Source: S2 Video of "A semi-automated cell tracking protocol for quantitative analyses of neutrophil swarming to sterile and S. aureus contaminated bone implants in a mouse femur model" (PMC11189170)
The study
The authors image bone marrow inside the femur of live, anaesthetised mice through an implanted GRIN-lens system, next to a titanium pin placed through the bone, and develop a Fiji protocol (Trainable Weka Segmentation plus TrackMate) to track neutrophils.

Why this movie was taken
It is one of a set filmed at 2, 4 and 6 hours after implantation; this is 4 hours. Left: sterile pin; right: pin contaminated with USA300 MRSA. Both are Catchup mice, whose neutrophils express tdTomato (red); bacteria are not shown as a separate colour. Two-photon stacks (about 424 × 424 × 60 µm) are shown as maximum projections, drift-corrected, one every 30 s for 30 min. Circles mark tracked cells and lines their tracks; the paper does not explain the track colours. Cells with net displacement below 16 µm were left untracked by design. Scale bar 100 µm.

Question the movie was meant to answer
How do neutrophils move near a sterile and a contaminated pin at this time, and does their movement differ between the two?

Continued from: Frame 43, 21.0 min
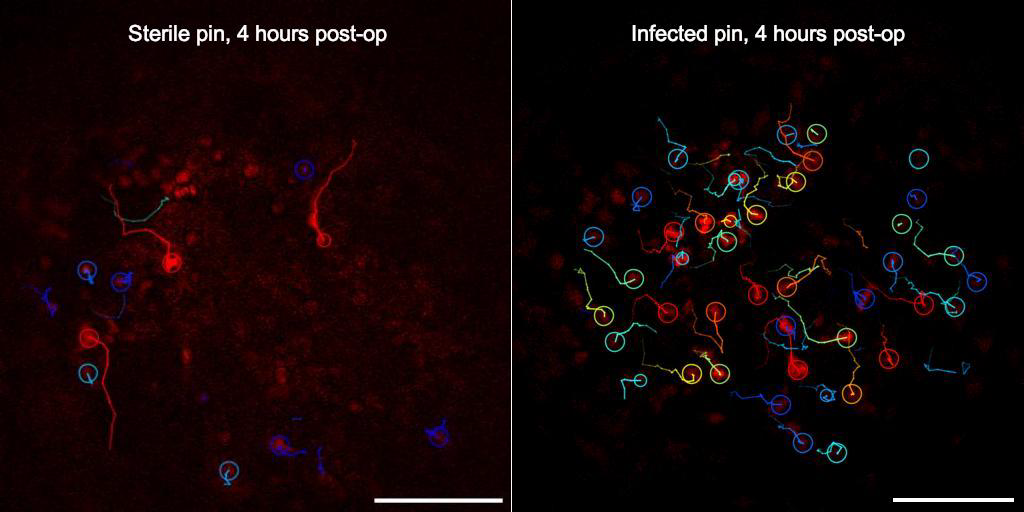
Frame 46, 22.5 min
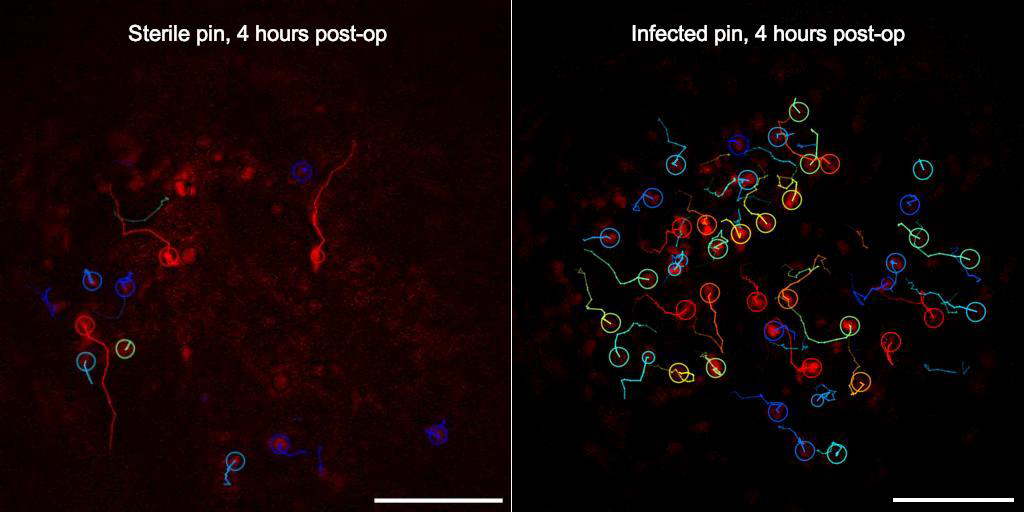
Beside the contaminated pin, the former gathering keeps dispersing, so the neutrophils still behave more like local searchers than a swarm. The two bright cells left from it move about 10 µm each, from roughly 38 to 43 µm apart, while the earlier departing cell turns, creeps some 10 µm and stalls. The overlapping upper pair stays together through 22.0 min, but then only one track remains, so separation in depth or a mislink is possible. Three nearby cells move 10 to 16 µm toward the centre, perhaps following a shared local cue or path. Meanwhile, several right-hand cells travel 14 to 19 µm, mostly outward, arguing against one common target.

Beside the sterile pin, the upper crawler's body catches up with its drawn-out front and rounds by 22.0 min, then tapers ahead again. This supports the earlier reading of front extension, and fits actin-driven protrusion followed by rear contraction. Several left-flank cells creep 9 to 10 µm, but only eleven are circled against just over forty.

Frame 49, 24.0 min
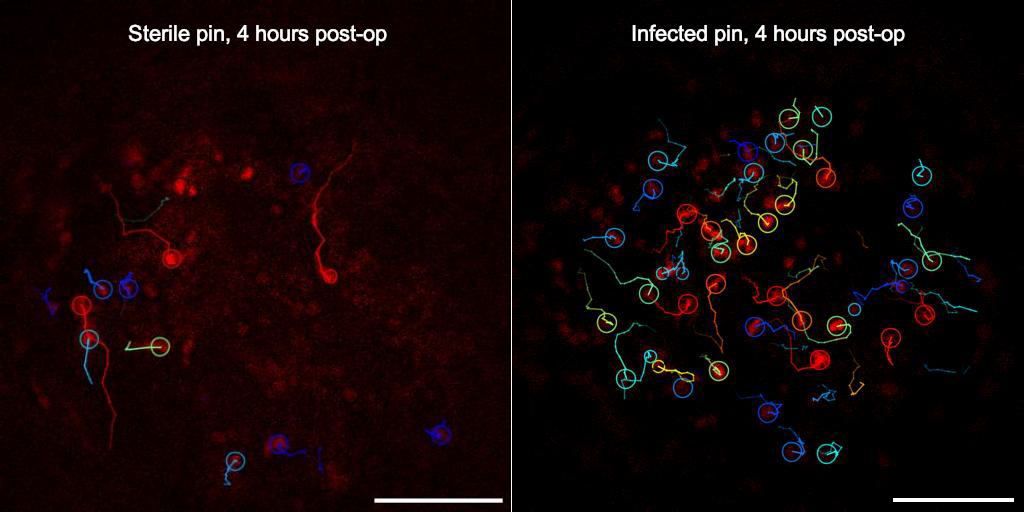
Beside the contaminated pin, the neutrophils from the earlier gathering keep spreading, which further supports local search over swarming. The two bright cells left from it move roughly 15 and 10 µm apart, ending about 60 µm from one another, while the cell that departed first turns back about 10 µm. Just above, one neutrophil crawls about 21 µm away and a neighbour advances some 17 µm into the place it left. They may share an easy path or short-lived cue, or the follower may simply be filling vacated space. Two lower-left cells travel 18 to 20 µm on different headings, so no common target appears.

Beside the sterile pin, several cells burst and pause. A newly tracked one covers about 27 µm, half of it in 30 s, while the upper crawler advances some 20 µm, then stops and rounds up. On the left, one cell jumps about 18 µm to within 13 µm of the persistent cell, which then moves away. This could be contact-triggered repulsion or coincidence. Eleven are circled there, against just over forty.

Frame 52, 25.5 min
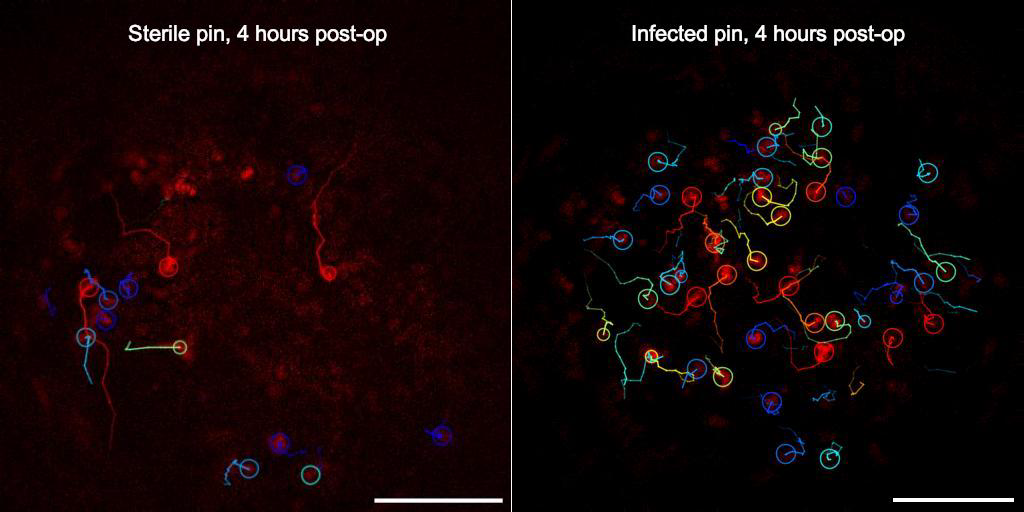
Beside the contaminated pin, neutrophils keep making brief contacts without any one becoming a hub. Two upper central cells pass closely: one turns and covers about 14 µm in the first 30 s, the other advances later in the opposite direction, and they end about 22 µm apart. Just left, another pair closes from about 20 to 9 µm by 24.5 min, then only one track remains, so contact, overlap in depth or a lost track are all possible. The two bright cells from the old gathering stop separating at nearly 60 µm; one briefly stretches, then compacts. The cell that left it first is approached to about 16 µm by another neutrophil, probably a chance meeting or short-range cue.

Beside the sterile pin, one neutrophil extends a nearly straight path past 40 µm, and the persistent left cell keeps going for about 15 µm, now closer to other neighbours, while the upper crawler stays rounded and nearly still. Thirteen cells are circled against about forty, so the contrast in number narrows slightly but remains.

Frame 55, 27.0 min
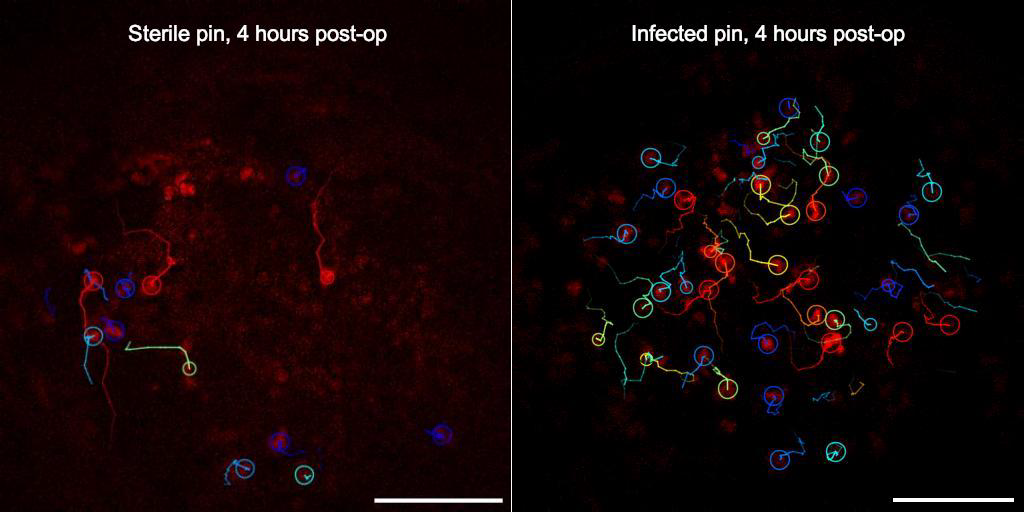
Beside the contaminated pin, the neutrophils begin another local gathering left of centre, where a closing pair recently lost one track. A neighbour holds position until 26.5 min, then surges about 10 µm toward that bright spot, cutting the gap from about 28 to 16 µm, while a third crawls roughly 12 µm in behind it. This sequence fits a short-range cue such as LTB4, but similar groups dispersed within minutes, so chance crowding remains possible. Three upper cells move 13 to 16 µm inward in a loose file, perhaps along an easy path, yet two central cells each travel about 18 µm away from the new gathering. The pair 16 µm apart stays adjacent without joining, and the bright cell below them stretches toward it.

Beside the sterile pin, the two upper crawlers now part in behaviour. The one nearer the mobile flank, which had halted and rounded up after its surge, stretches and resumes, covering about 17 µm by 26.5 min before nearly stopping. The other, which stopped more recently, stays rounded in place. A rounded pause is therefore reversible, and it ends at different times in different cells. The straight-running cell turns sharply and continues for about 18 µm. Twelve cells are circled, against just under forty.

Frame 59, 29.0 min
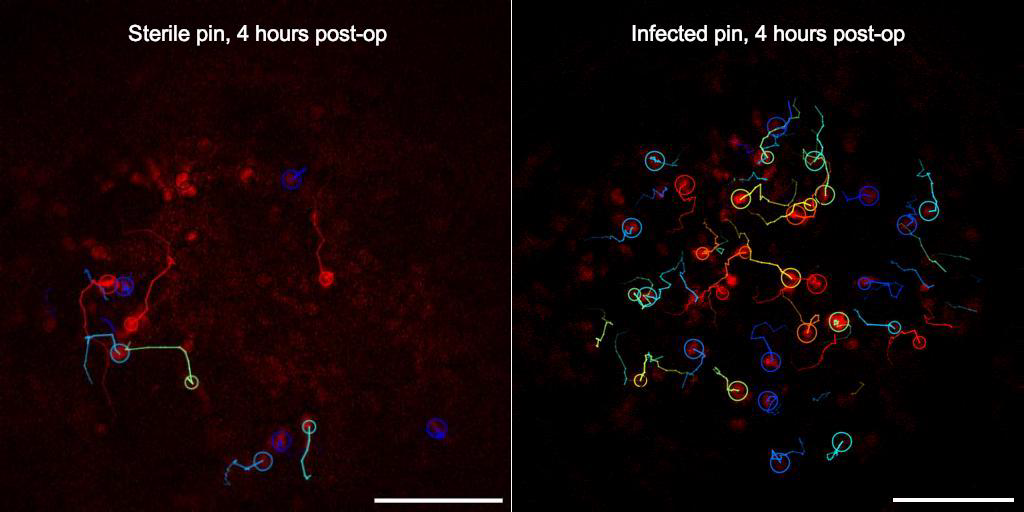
Beside the contaminated pin, the neutrophils' new left-of-centre gathering opens rather than builds. The cell that surged in meets another bright body, and by 28.0 to 28.5 min two bodies part there in opposite directions. The track follows one of them, perhaps by mislink, and the gap to the original bright spot widens from roughly 16 to 35 µm; the untracked body also ends well clear of it, close to the third cell. Below centre, the stretched bright cell closes on one member of the waiting pair from about 18 to 9 µm by 28.0 min; then one compact body and one track remain, through contact or overlap in depth. The other member crawls about 16 µm away. This partner exchange fits brief local encounters better than a swarm-retaining LTB4 relay. Two upper cells also pass each other.

Beside the sterile pin, one neutrophil low in the field crawls nearly 40 µm at about 19 µm/min, and the upper crawler that recently resumed covers some 35 µm, again matching speeds beside the contaminated pin. The other upper crawler remains rounded and still. Eleven are circled against just over thirty; the latter drop may partly reflect lost tracks, and cells first detected this late have little time to pass the 16 µm cut-off.

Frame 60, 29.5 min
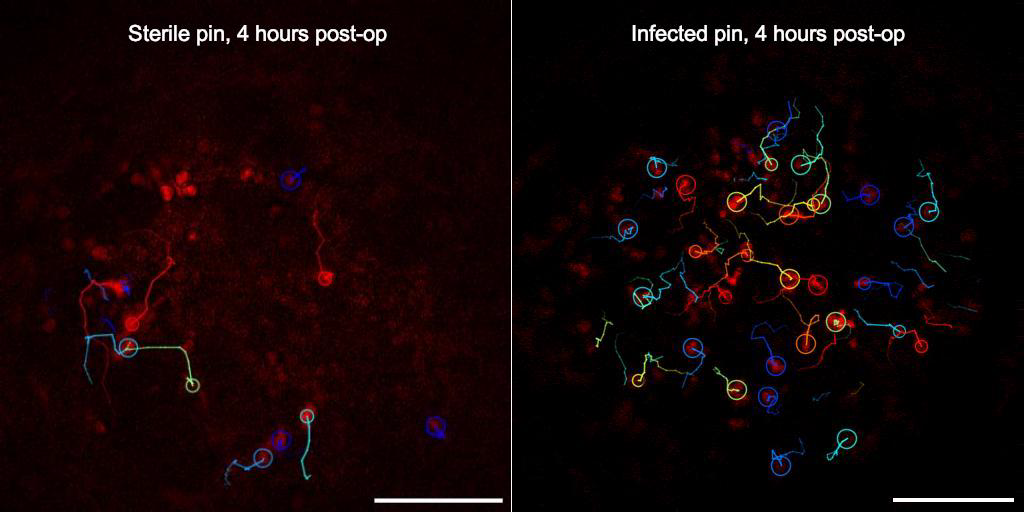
Over this last half-minute, neutrophils beside the contaminated pin still mix local approach with departure and show no shared focus. An upper cell surges about 12 µm inward, while another closes on a neighbour from about 15 to 6 µm. Below centre, the cell that left its former partner moves a further 9 µm or so away. The bright body formed by the other two now shows lobes beyond its circle, which suggests two touching or overlapping cells rather than one lost neutrophil. On the left, two tracks converge until only one remains, so contact and a tracking loss cannot be separated.

Beside the sterile pin, one low cell continues at nearly 20 µm/min, while another on the left creeps about 8 µm toward its neighbour. On the upper left flank one bright cell reaches its neighbour and stretches against it as both lose their circles, so part of the fall to nine tracks is contact, not cells disappearing. Higher up, the small untracked cluster is still there, with three or four touching cells. With about thirty-one circled beside the contaminated pin, these two fields differ mainly in how many neutrophils migrate, with no clear gain in peak speed and no large swarm on either side; a single pair of fields cannot show that infection is the reason.

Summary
Marrow stores neutrophils, and injury or infection loosens their retention and sets them crawling. At 0.0 min neutrophils already populate both marrows: scattered and mostly rounded beside the sterile pin, brighter and more grouped beside the MRSA-contaminated pin.

Beside the contaminated pin, many crawl throughout in a stop-and-go way, often at 12–16 µm/min over short stretches, with turns and differing headings. They repeatedly meet and part. The tightest gathering forms just below centre at 18.0 min, begins shedding cells by 19.5 min and disperses by 24.0 min; another, left of centre, forms around 27.0 min and opens by 29.0 min. No common target appears.

Beside the sterile pin, most cells barely move at first, but several on one flank become mobile by 12.0 min. A few then crawl persistently from about 16.5 min, some reaching about 20 µm/min, and they stop, round up and restart independently. Their alternating stretching and rounding fits actin-driven protrusion followed by rear contraction. Three or four other cells gather and stay together. Local cues may guide cells on both sides, but none is imaged.

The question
Partly answered. The clearest difference is how many neutrophils are tracked as migrating: the contaminated side has about 29 circled cells at 0.0 min, about 40 from 10.5 to 24.0 min and 31 at 29.5 min, against 6–13 beside the sterile pin. Rough counts of all visible bodies differ less. Speeds overlap: tracks average about 8 µm/min on both sides, peaks are similar (12.0, 19.5 and 29.0 min), and headings vary on both. The companion movies show the same direction at 2 h (roughly 6–21 sterile against 19–45 contaminated) and 6 h (6–14 against 30–63). No large, stable swarm is visible; 18.0–24.0 min shows a gathering dissolving.

The counts exclude slow cells, including any that arrest in a cluster, and do not give a motile fraction. Weaker sterile contrast, lost tracks and mislinks also affect them, and tracks cut short at the ends of the movie may lower the first and last counts. With one field per condition, unseen bacteria and no marked pin, neither infection's general effect nor movement toward the pin can be established.

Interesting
1. *Neutrophils beside the contaminated pin gather, then leave (18.0–24.0 and 27.0–29.0 min).* In skin and lymph node, GRK2 desensitises the LTB4 and CXCR2 receptors and so makes swarming cells stop; cells lacking GRK2 fail to stop where others accumulate (PMC9038224). Cells that pass through may therefore not meet enough attractant to arrest. Dispersal is well supported; the mechanism is a guess, and chance meetings remain possible. Compare contact lifetimes with simulated random encounters, then block BLT1; if arrest is not engaged, deleting GRK2 should change little.

2. *The longest-lasting group is beside the sterile pin.* Two bright bodies appear by 12.0 min, a fast cell runs up to them and stalls, the bright area grows about fourfold by 16.5 min, and three distinct cells are in contact from 17.0 min. Three or four remain at 29.5 min. They change shape and rearrange, which argues against a clump of dead cells. A small damage focus, a vessel or a niche could hold them. I am fairly sure of growth and persistence, not of identities or of how much is cells rising into view. Label vessels, CXCL12 stroma and dying cells, and follow the group in depth.

3. *Migration beside the sterile pin concentrates on one flank (12.0, 24.0 and 29.5 min).* About two-thirds of the tracks lie in some two-fifths of the field. Local damage or an easier path could explain this, though uneven optical clarity could too. Confidence is moderate for the pattern, low for the cause. Map motility against pin distance, vessels and collagen in several mice.

